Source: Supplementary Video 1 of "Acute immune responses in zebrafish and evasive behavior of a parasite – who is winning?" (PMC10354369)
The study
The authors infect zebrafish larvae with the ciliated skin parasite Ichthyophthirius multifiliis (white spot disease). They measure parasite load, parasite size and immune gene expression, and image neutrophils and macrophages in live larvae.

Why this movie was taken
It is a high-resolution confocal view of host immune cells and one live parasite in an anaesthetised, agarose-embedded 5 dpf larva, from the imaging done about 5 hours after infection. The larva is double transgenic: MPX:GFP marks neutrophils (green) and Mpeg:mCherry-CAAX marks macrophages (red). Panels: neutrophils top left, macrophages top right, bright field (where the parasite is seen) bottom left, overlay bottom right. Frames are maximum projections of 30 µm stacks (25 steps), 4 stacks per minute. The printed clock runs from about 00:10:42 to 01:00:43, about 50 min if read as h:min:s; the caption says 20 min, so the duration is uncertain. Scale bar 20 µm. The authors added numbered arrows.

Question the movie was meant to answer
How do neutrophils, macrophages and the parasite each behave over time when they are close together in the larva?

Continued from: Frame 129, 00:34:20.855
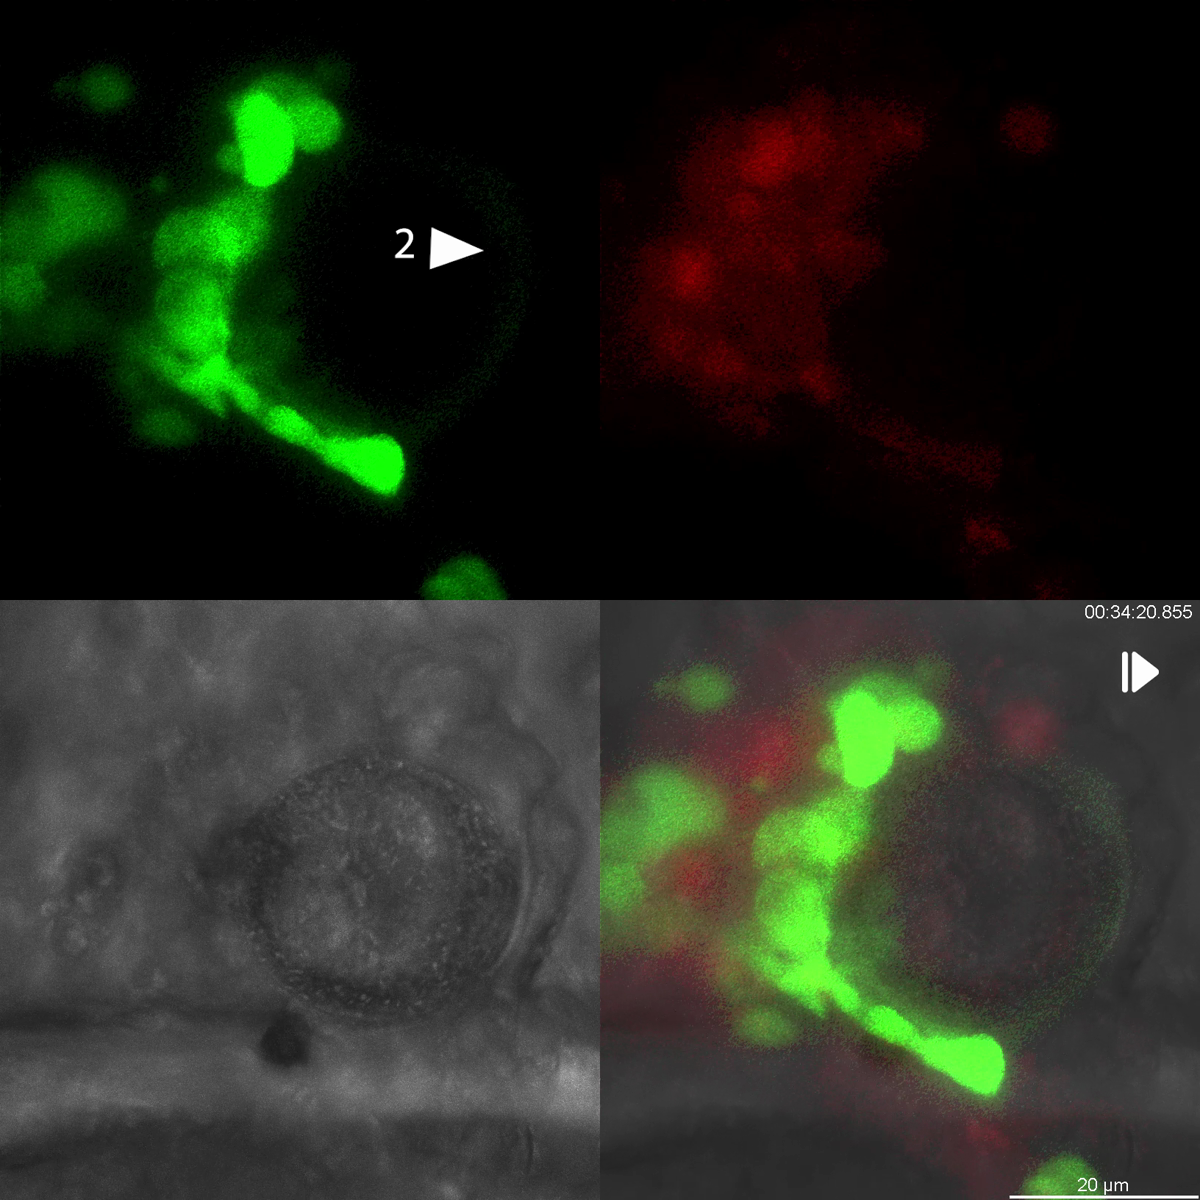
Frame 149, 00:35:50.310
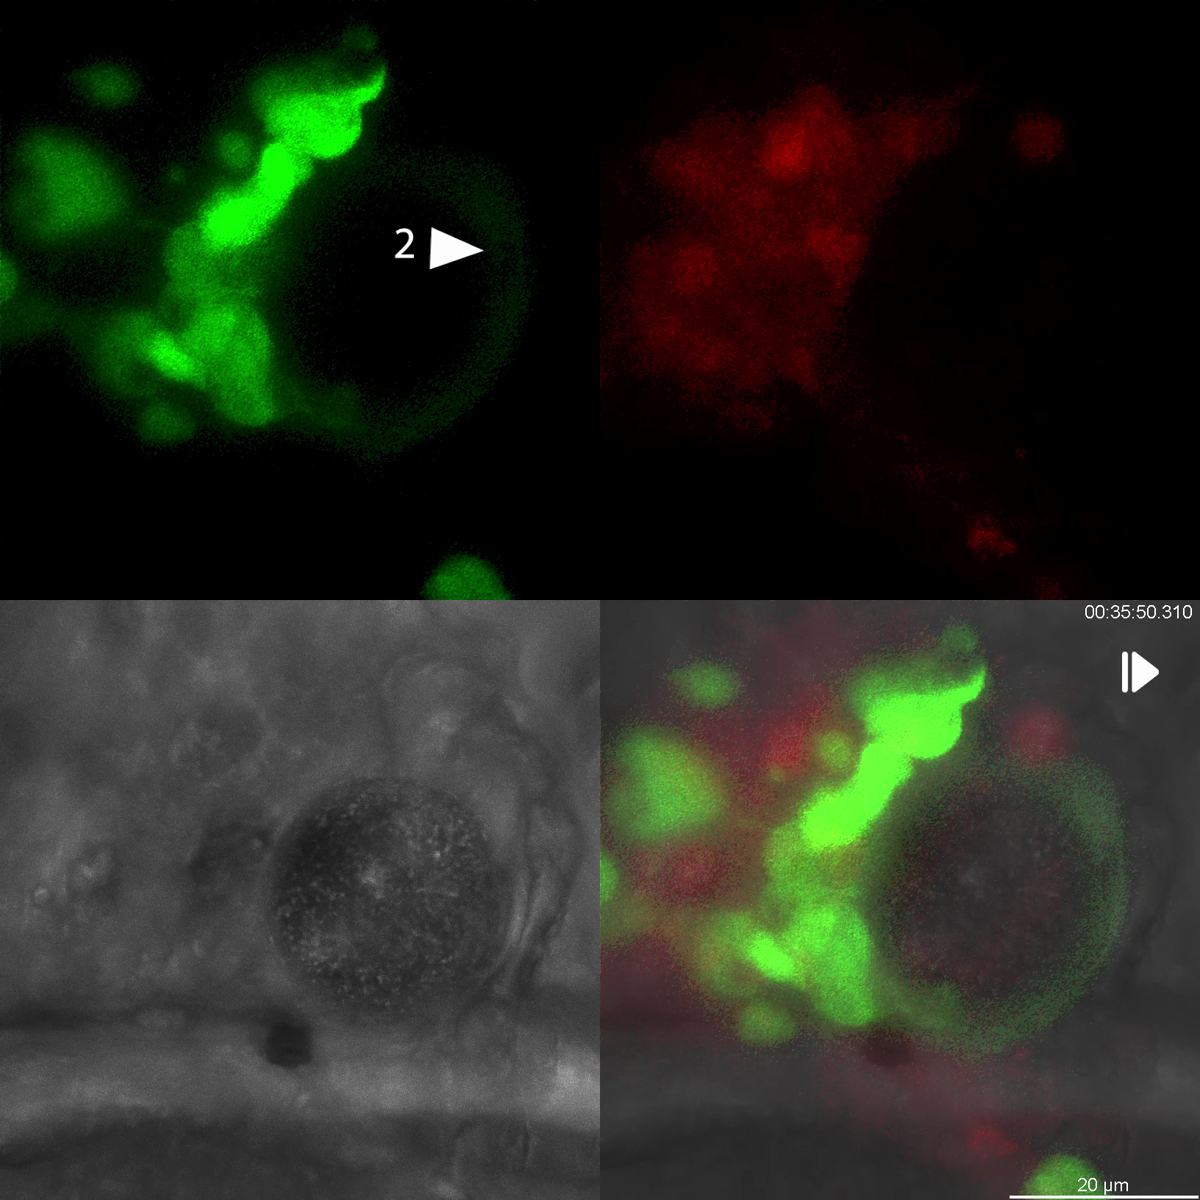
The neutrophil structure below the parasite has either burst or been pulled into the crowd very quickly, while MPX:GFP accumulates around the parasite. The beaded strands first merge into a smooth rod. Fifteen seconds later its outer 13 µm or so is gone, leaving a faint pointed trace that joins the rim. Retraction would have to approach 50 µm/min, unusually fast for crawling, so lysis releasing soluble GFP is plausible. A brighter neutrophil in the lower crowd keeps recoil possible.

The rim broadens into a lower and far-side crescent and levels off, as overall neutrophil signal falls slightly, so scattered light is unlikely and GFP filling the pocket is favoured. Its steepest rise spans the rod's disappearance, which fits release from this cell. However, the rim began two minutes earlier and was already at more than half its final strength, so a single burst cannot explain it all; this cell may have leaked first, or others contributed.

Higher up, neutrophils stretch along the border, and one extends a curved spike. The Mpeg:mCherry patch disappears with the rod, strengthening the bleed-through case, though a faint thread remains. The main macrophage group stays anchored along the border. The parasite looks smaller and darker, probably through refocusing, and remains intact.

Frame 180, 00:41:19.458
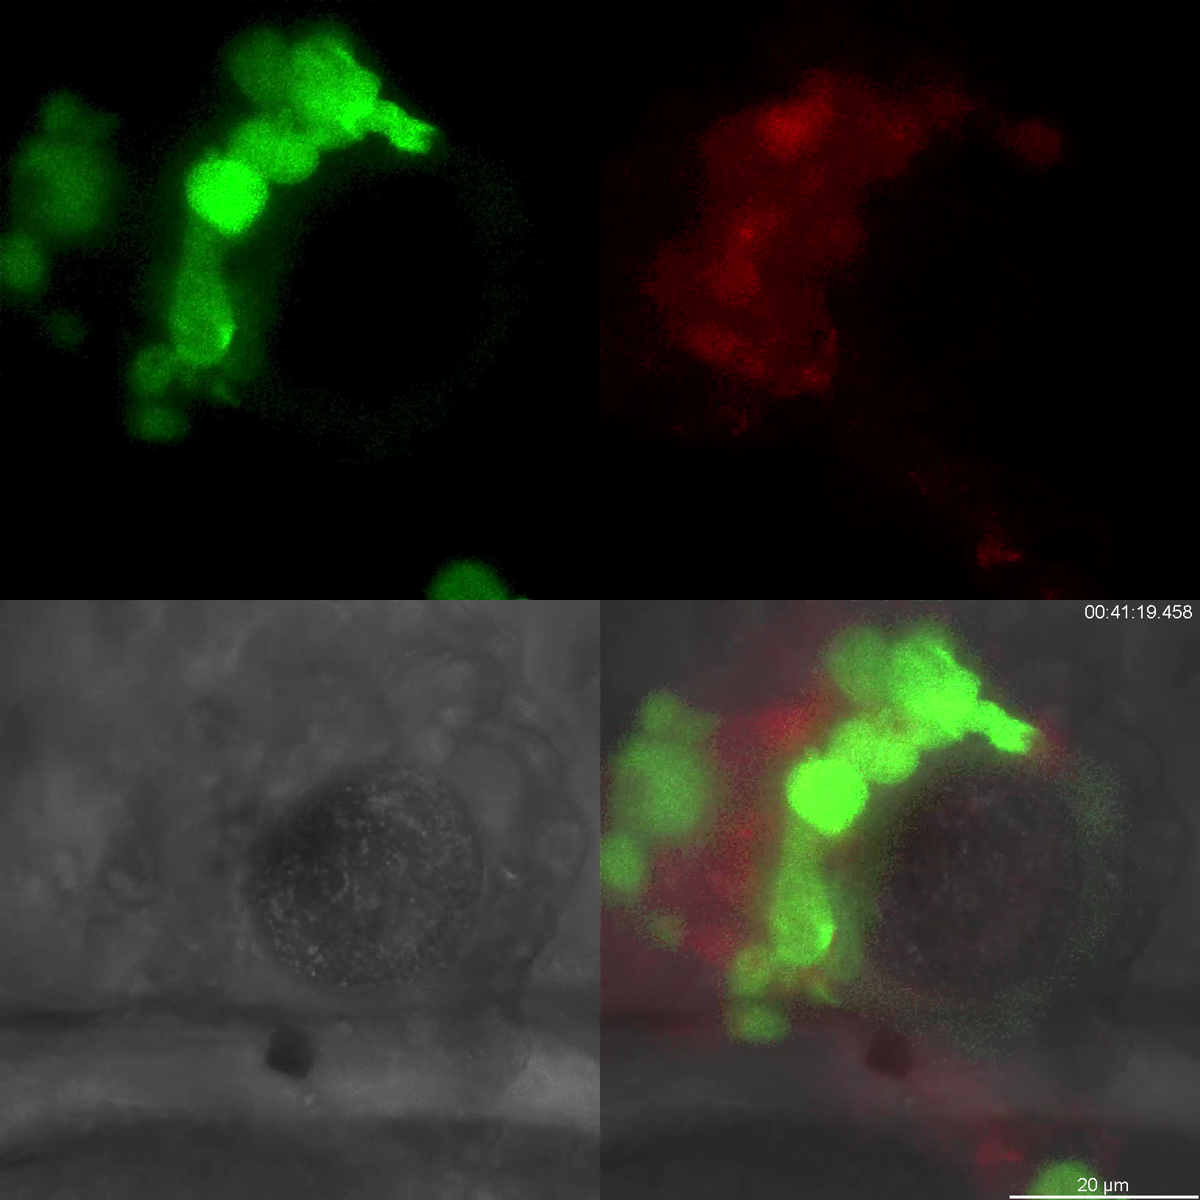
The neutrophil crowd draws in from the parasite's lower margin and pushes around its upper margin instead. In the first two minutes, a lower MPX:GFP neutrophil sends a thin spike, then a broad ragged sheet, along the parasite. The upper neutrophil meanwhile crawls outward into a hook. The movie then skips from 37:49 to 40:33, when the sheet is gone, the lower crowd is narrower and the hook has drawn in. Over the next 45 seconds, a bright, spiky neutrophil at the upper end of the crowd lengthens one short nub into a knobbly process of about 7 µm over the parasite's upper margin. Whether it is the cell that hooked cannot be told across the skip. The bright border neutrophil has become an 8 µm ball, probably after losing polarity.

The GFP rim holds until about 37 minutes, falls to about half across the skip and is faint and patchy by 41:19, while neutrophils stay bright. Released GFP was probably draining or degrading without replenishment, though refocusing may contribute.

Mpeg:mCherry macrophages now form a concave band along the parasite, reaching toward the upper fragment, so they are slow rather than anchored. The parasite sits a few micrometres nearer the crowd, its outline intact.

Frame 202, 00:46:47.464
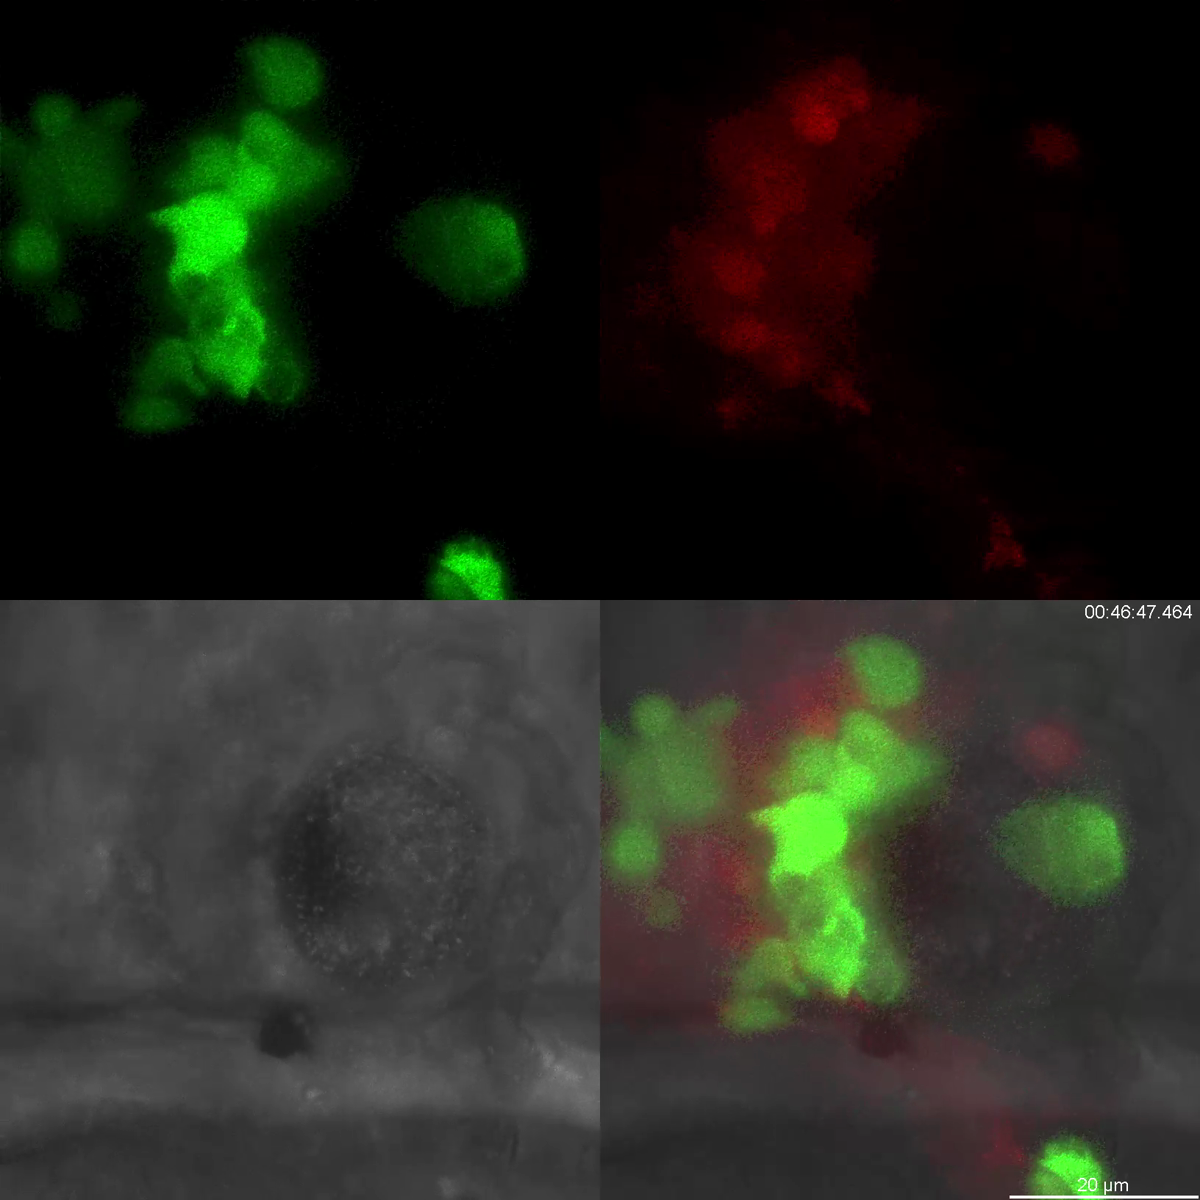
A whole neutrophil has left the crowd and crossed the parasite's upper margin to its far side, the first clear example here. The knobby process was probably its leading part: within a minute it becomes a rounded body, then detaches. The cell thins and dims as it spreads over the parasite, briefly splits into two lobes, and gathers into a teardrop with a bright, blunt front at the far border. It covers roughly 15 µm in 4.5 minutes, fitting actin-driven crawling, though the turning parasite could help carry it.

Below, another neutrophil extends a thin sheet that becomes a bright, ragged arm, then pulls back about 8 µm within a minute into folds. The ball-shaped border neutrophil becomes spiky away from the parasite, suggesting repolarisation.

The MPX:GFP rim has nearly vanished, still consistent with released GFP clearing. Mpeg:mCherry macrophages withdraw their upper extension, leaving the upper fragment isolated. The parasite looks narrower, perhaps from refocusing, but remains intact with shifting granules.

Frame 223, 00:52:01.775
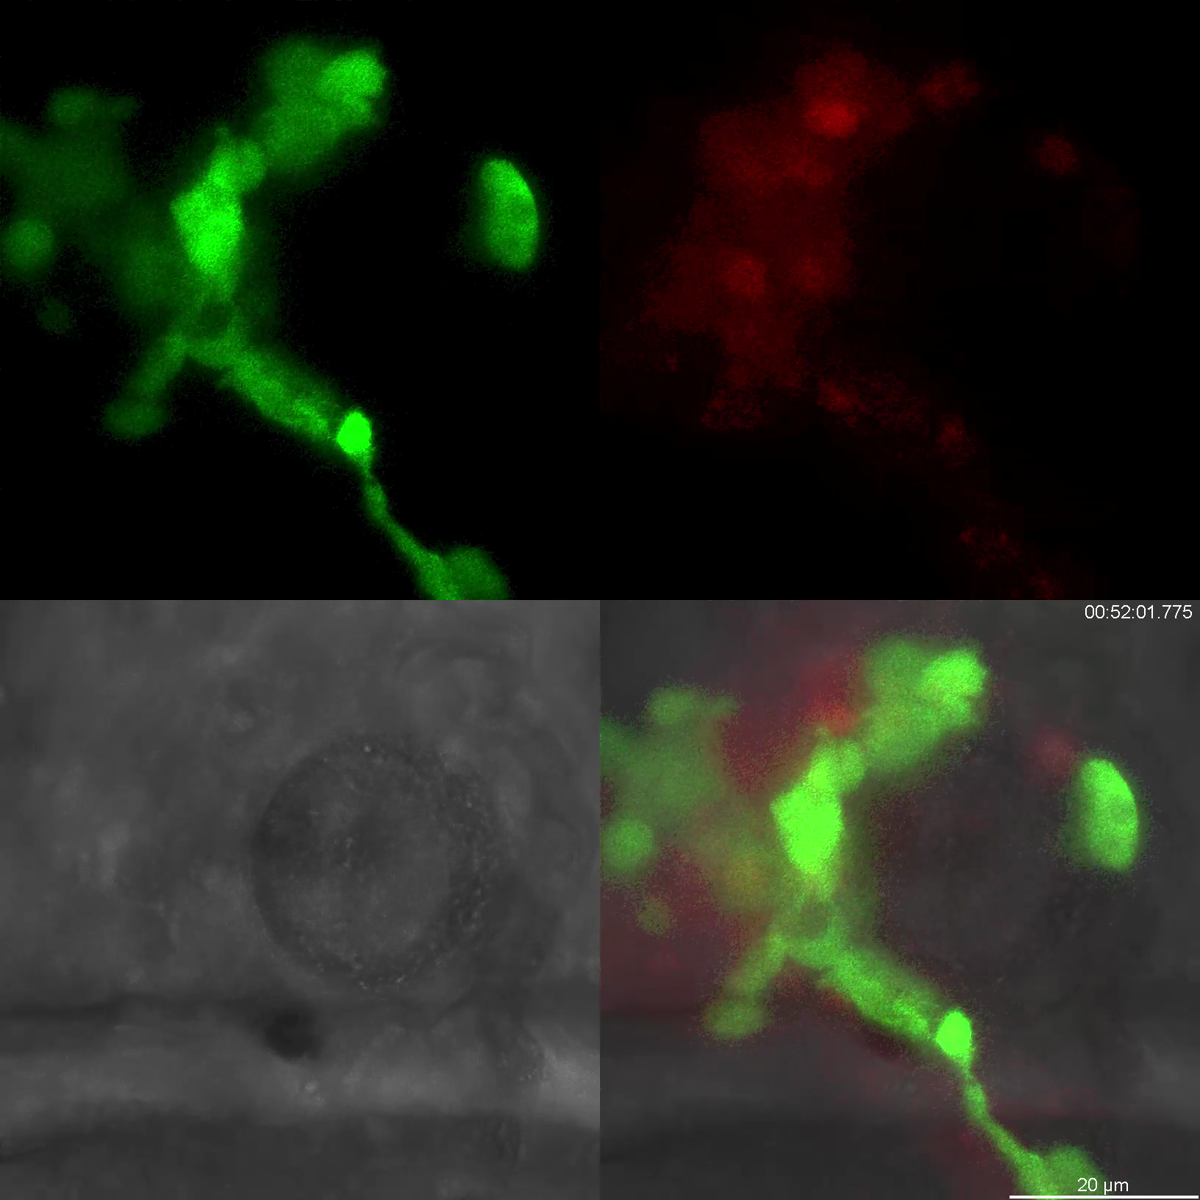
A neutrophil outside the crowd now reaches up from below the parasite as the crowd extends toward it, probably guided by a shared attractant or by neutrophil-to-neutrophil signals such as LTB4, known from swarming elsewhere (PMC8298094). Its first short protrusion is withdrawn by 47:47. A second, ruffled MPX:GFP front then advances about 12 µm in 90 seconds, hovers and slips back slightly for nearly two minutes, then moves on. A thin stalk links the bright tip to the dimmer body behind. The crowd's lower arm lengthens to meet it, and by 52:01 they touch in projection; fusion or transfer of contents cannot be judged.

Neutrophils above also stretch over the parasite's upper margin. The bright border neutrophil extends away from the parasite, then withdraws and turns its elongation downward. The far-side cell draws in its tail and flattens into a bright half-moon there.

Part of the Mpeg:mCherry strand was present where no neutrophil lay, so bleed-through cannot explain all of it; a thin macrophage process is again plausible. The intact parasite looks broad and round again, supporting refocusing over shrinkage.

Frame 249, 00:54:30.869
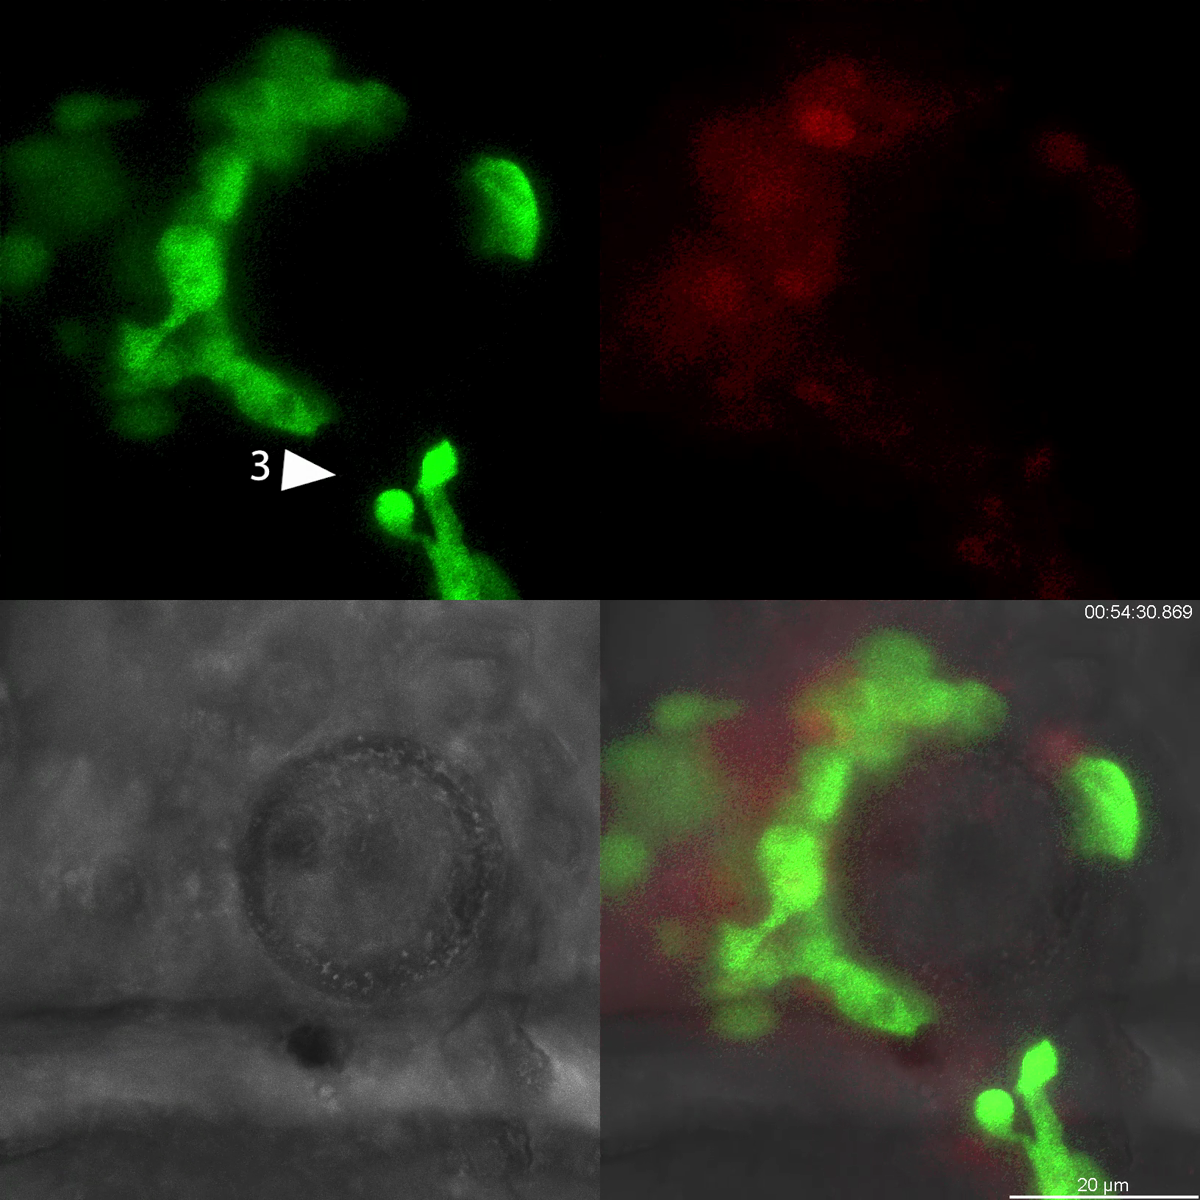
The reaching neutrophil abandons its leading tip and builds a new front beside it. By 52:46 the bright MPX:GFP tip is a spindle barely touching the crowd's arm, and 15 seconds later a gap opens, so the meeting gave no lasting link. The tip rounds into a 5 µm ball on a thin tether, probably because its actin-driven push failed, while a side bud extends about 8 µm into a bright, angular front. The ball shrinks to about 4 µm as this front brightens, suggesting cytoplasm flowing back through the tether, although it could still pinch off.

The crowd's arm draws back a few micrometres and gains a ring-edged pocket, perhaps a vacuole. The bright border neutrophil swaps its downward process for a long, fan-tipped one pointing away from the parasite. Upper neutrophils spread further over its margin; the far-side cell holds its place.

An Mpeg:mCherry spot follows the reaching neutrophil's front, indicating bleed-through, but a patch beyond stays put, as a macrophage process would. The intact parasite's granules now show as a peripheral ring, probably through refocusing or rotation.

